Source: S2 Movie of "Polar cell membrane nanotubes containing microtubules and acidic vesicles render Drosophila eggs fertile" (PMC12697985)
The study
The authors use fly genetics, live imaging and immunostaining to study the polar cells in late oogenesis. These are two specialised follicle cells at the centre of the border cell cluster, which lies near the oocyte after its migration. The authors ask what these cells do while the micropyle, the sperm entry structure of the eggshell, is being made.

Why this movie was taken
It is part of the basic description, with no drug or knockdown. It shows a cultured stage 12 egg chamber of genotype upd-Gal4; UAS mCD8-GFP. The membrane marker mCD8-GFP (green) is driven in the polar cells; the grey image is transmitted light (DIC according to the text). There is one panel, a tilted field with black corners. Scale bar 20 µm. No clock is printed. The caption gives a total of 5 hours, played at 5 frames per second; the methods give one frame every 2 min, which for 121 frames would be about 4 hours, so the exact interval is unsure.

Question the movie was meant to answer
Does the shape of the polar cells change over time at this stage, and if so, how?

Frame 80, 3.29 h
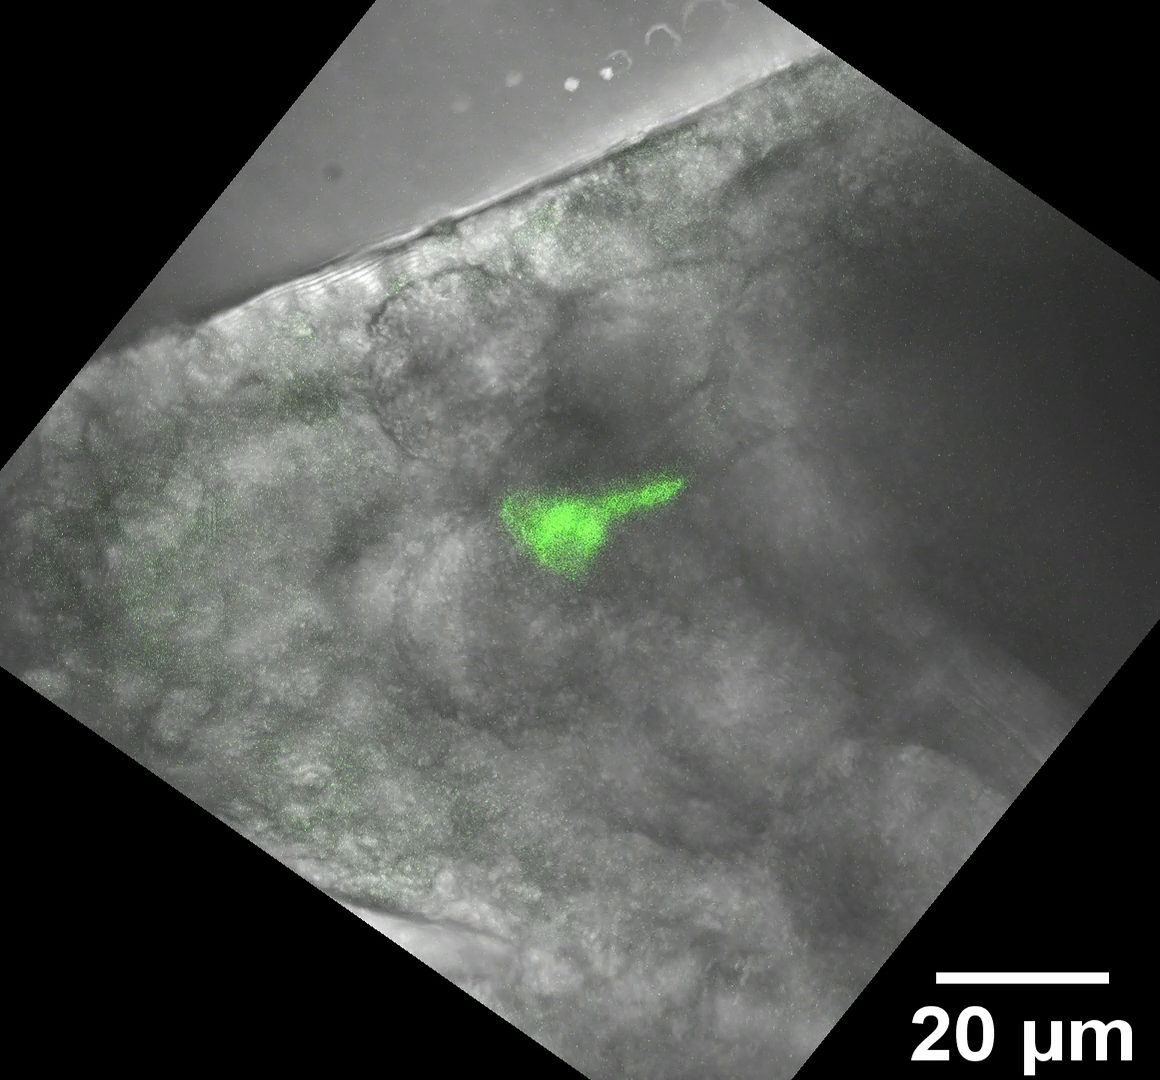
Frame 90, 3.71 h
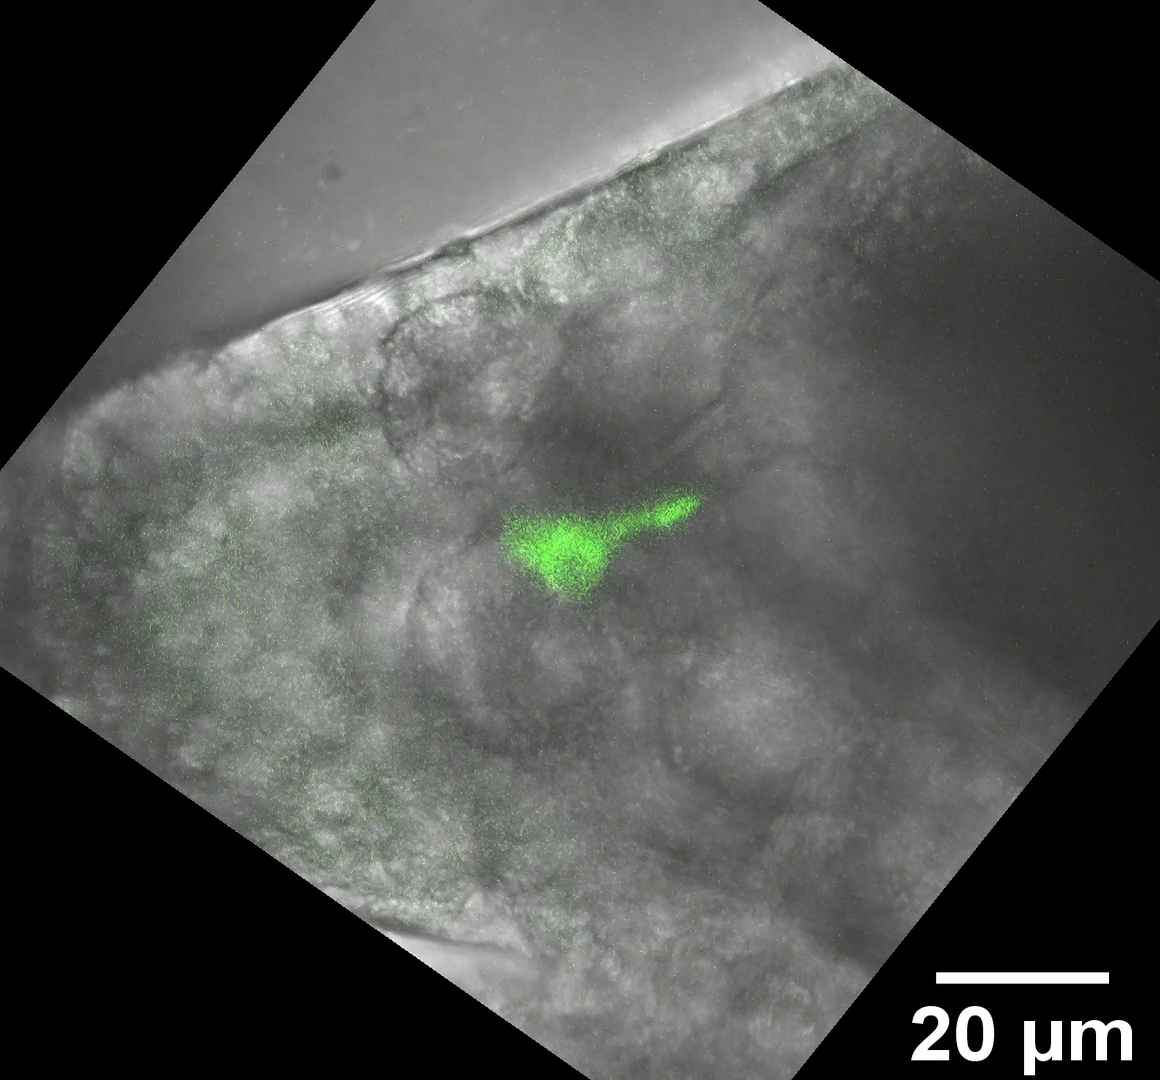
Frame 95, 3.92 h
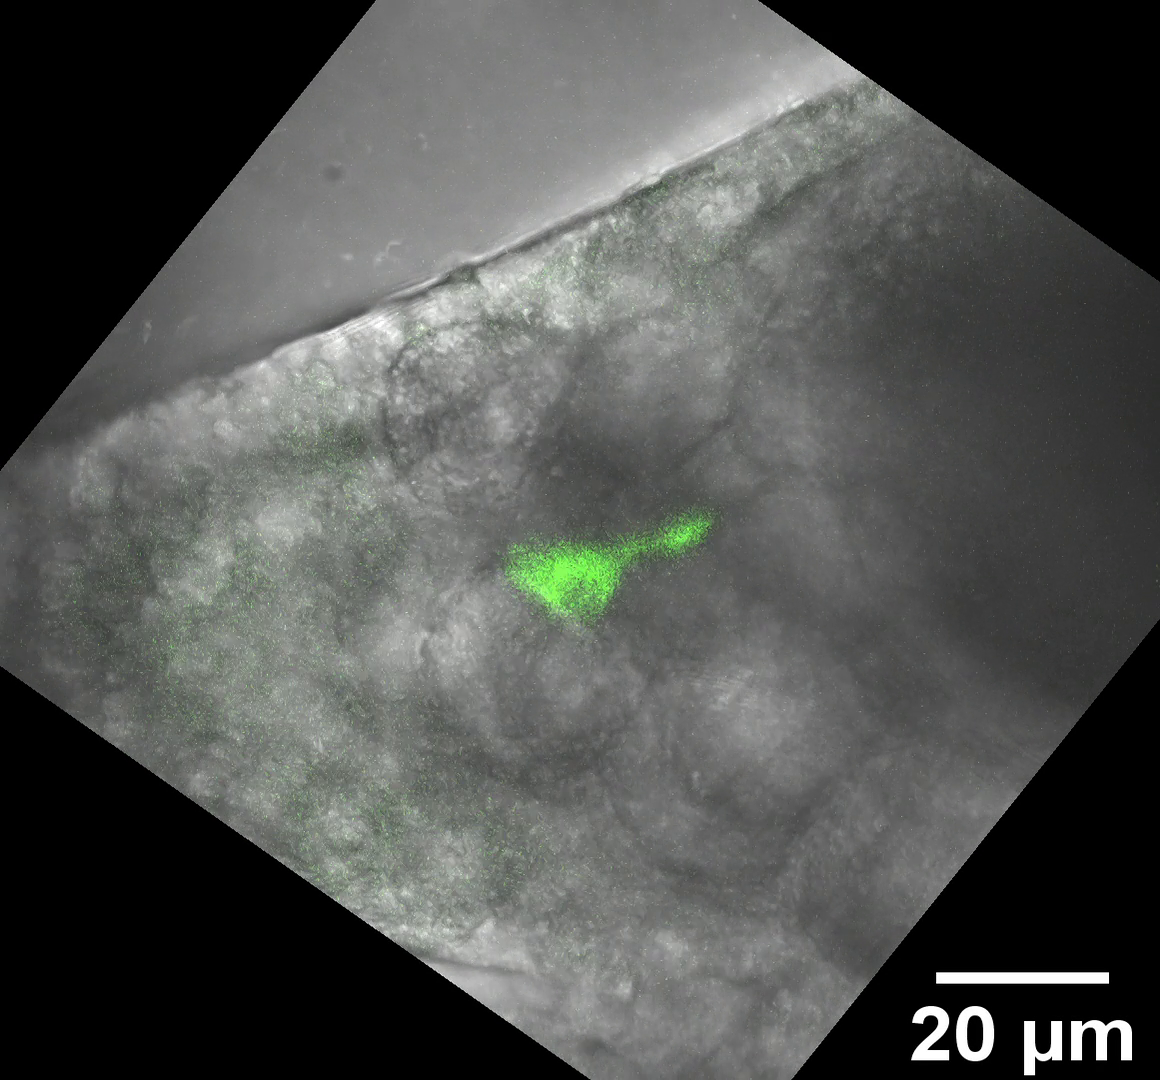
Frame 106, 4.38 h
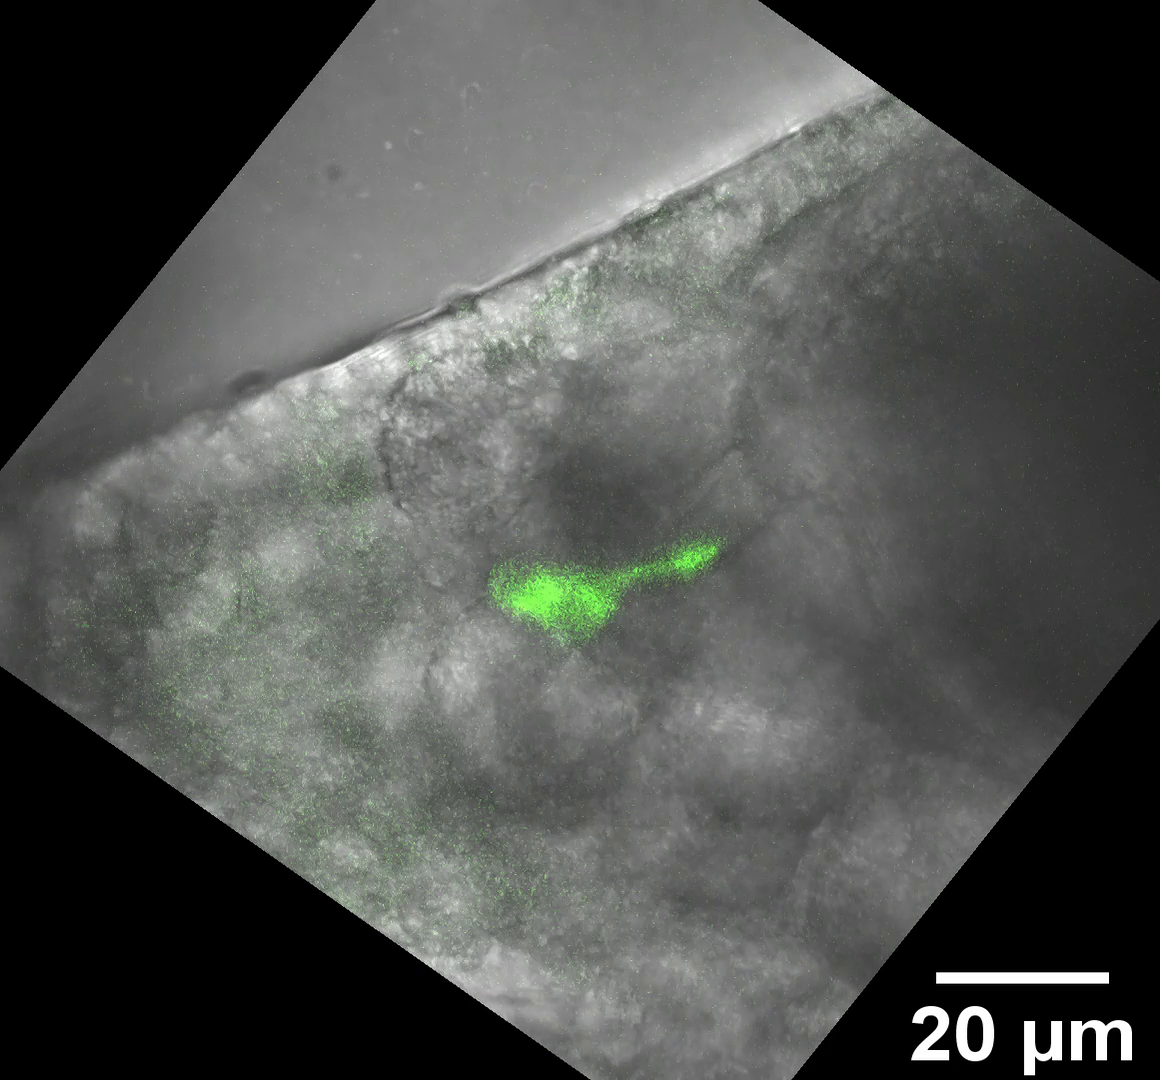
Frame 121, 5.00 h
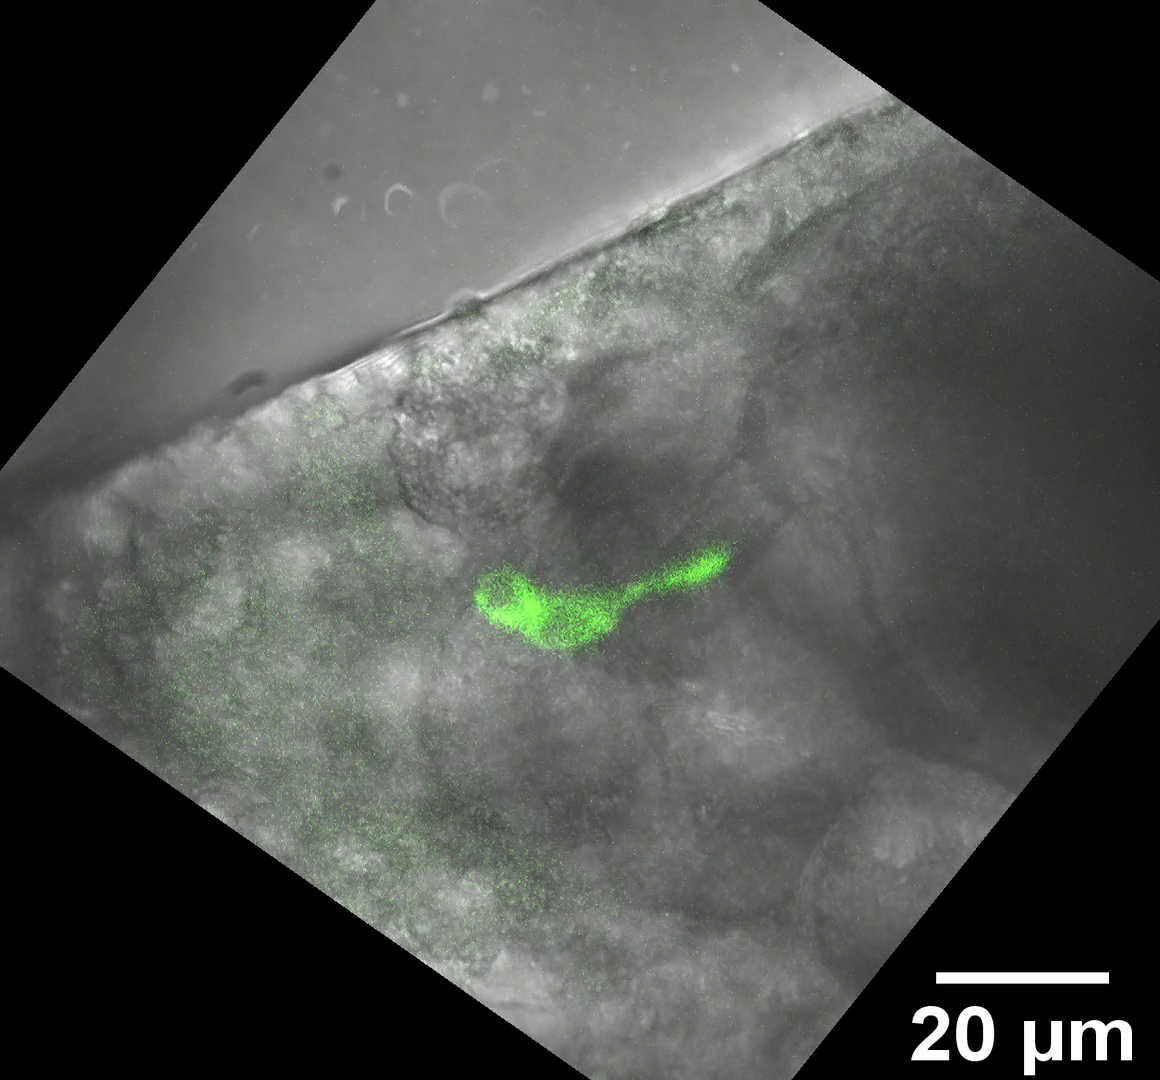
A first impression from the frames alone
A labelled rear corner precedes a round rear lobe, as if the two polar cells slide from side by side to end to end. Seen: the rear corner becomes pointed and more strongly labelled around frame 79. The body flattens and lengthens while its lower part dims. From about frame 111 a small rear lobe and a larger front lobe are outlined by mCD8-GFP, each with a dimmer centre. Inference: the rear corner and the later lobe are probably one continuous event, with one polar cell moving behind the other. This would contribute to elongation separately from finger growth. A hollow round lobe could also be one cell's vacuole or a rounding, unhealthy cell, or a second cell that was always there and came into focus.

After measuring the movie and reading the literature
Polar cell body lengthens backwards, showing two lobes
In one movie of a fly polar cell pair growing its finger toward the egg, the body also lengthens backwards in the second half and ends as two hollow lobes, probably the two cells lying obliquely; that one cell slid behind the other is not shown.

Two polar cells at the heart of the border cell cluster send a finger toward the oocyte, and the paper measures that finger. The first reader noticed that the rear of the body changes too and suggested that one cell slides behind the other.

What cannot be tested comes first: there is no nuclear marker, z-stack, two-colour label or death reporter, and this is one chamber. The slide is seen in 0 of 5 other movies opened.

The appearance itself is real. The rear corner sharpens around frames 75-79, a rim with a dark centre appears around 107-110, and by 111-121 two lobes are plain. From frame 73 to 121 the body grows from 9.4 to 15.1 µm and the finger from 9.8 to 14.8. Between 79 and 121 tip-to-rear distance grows 9.3 µm at the lowest threshold and 9.5 at the usual one. The reported flattening is not confirmed.

Several measurements count against a simple remodelling story. The body was 14.1 µm long at frame 1 and 8.7 at 49, so the net gain is only about 1 µm. Body length and green signal fall and rise together (r = 0.81), and late on the rear edge becomes about twice as sharp while the finger edge does not. Part of the lobe's appearance is thus probably the rear cell entering the plane.

The lobes are most simply the two polar cells. Fig 1B and 1C, with the same marker, show two dark membrane-bounded compartments. Two of five other movies show them clearly; in S6 they are about 8 µm apart, the spacing found here. A dying cell is less likely, because the front lobe is hollow too and nothing fragments, but this is untested.

The slide is not shown. Both centres are located together at one sampled frame, 117, where their line is still about 41 degrees off the finger. The starting arrangement is unmeasured. S6 appears to rotate, but finger and pair turn together (about 67-80 to 57-66 degrees between them; positions). S7 stays side by side, though drug-treated. Fixed stage 13 examples vary, and Fig 1C is side by side.

The paper prints the two-lobed shape in Fig 3H-J without comment and plots only the finger. Known cluster turns are earlier and involve the whole cluster. What is left as new is modest: a late backward lengthening of the body in one movie, in one image plane, with ordinary cell geometry the likeliest source of the lobes.

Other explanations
1. Mainly focus or tilt change revealing an already staggered pair (about 22%). For: body length tracks brightness down and up (r = 0.81), the body was as long at frame 1 as at the end, and rear edge sharpness doubles while the finger's does not. Against: tip-to-rear grows equally at very low thresholds, so defocus alone fails; hiding 30 µm as 20 µm by tilt needs about 48 deg, which should have blurred or lost the finger (inference).
2. True slide from side by side to end to end (about 13%). For: the rear lobe appears behind the front one, with body lengthening. Against: both centres are located only near the end, still about 41 deg off the finger. In S6 the line between the dark discs changes only from about 67-80 deg to the finger (frames 6, 14) to about 57-66 deg (frames 55, 70), because finger and pair turn together (arithmetic on positions; few frames, no error estimate). S7 stays side by side, but is nocodazole-treated. 0 of 5 other movies show the slide.
3. Vacuole or a rounding, dying cell (about 8%). For: hollow and round, late in culture. Against: the front lobe also has a dark centre, no fragments are seen, lengthening continues to the last frame, and similar discs are present in S6 early. Not tested by any death marker.
Bleaching is not the main cause, since green sum rises late.

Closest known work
PMC12697985 (opened, in passages): nearest; same cells, marker and movie. Reports finger growth and prints the two-lobed shape. Left as new: a measured late lengthening of the body and a description of the rear lobe, in one movie. PMC4892338 (opened, in passages): review stating that the whole border cell cluster turns about 90 deg on entering the egg chamber and turns again at the oocyte so its apical side faces it; an earlier, whole-cluster turn, not a rearrangement within the polar pair. PMC6922378 (Dlg5) and PMC10693066 (border cell transcriptome): titles and openings only, not opened; about cluster migration. Seven searches showed no report of polar pair rearrangement at stages 12-14. Only open papers are covered; Margaritis 1984, cited by the source for micropyle ultrastructure, could not be read.

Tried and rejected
An h-minima hole detector at sigma 5 found no hole in any frame, even visible ones; a 12-sector ring score was positive only around 113-121 and negative for other sampled frames; a heavily eroded minimum search found nothing. None is used as a negative. Grey images around the lobe showed no recognisable nucleus or vacuole edge. A phase-correlation tissue frame gave a rear retreat of about 12 µm from frame 53 to 121 with the tip nearly still; not relied on because nurse cells move. S6 looked like a repeat of the turn, but most of it disappears when the finger's own turn is subtracted.

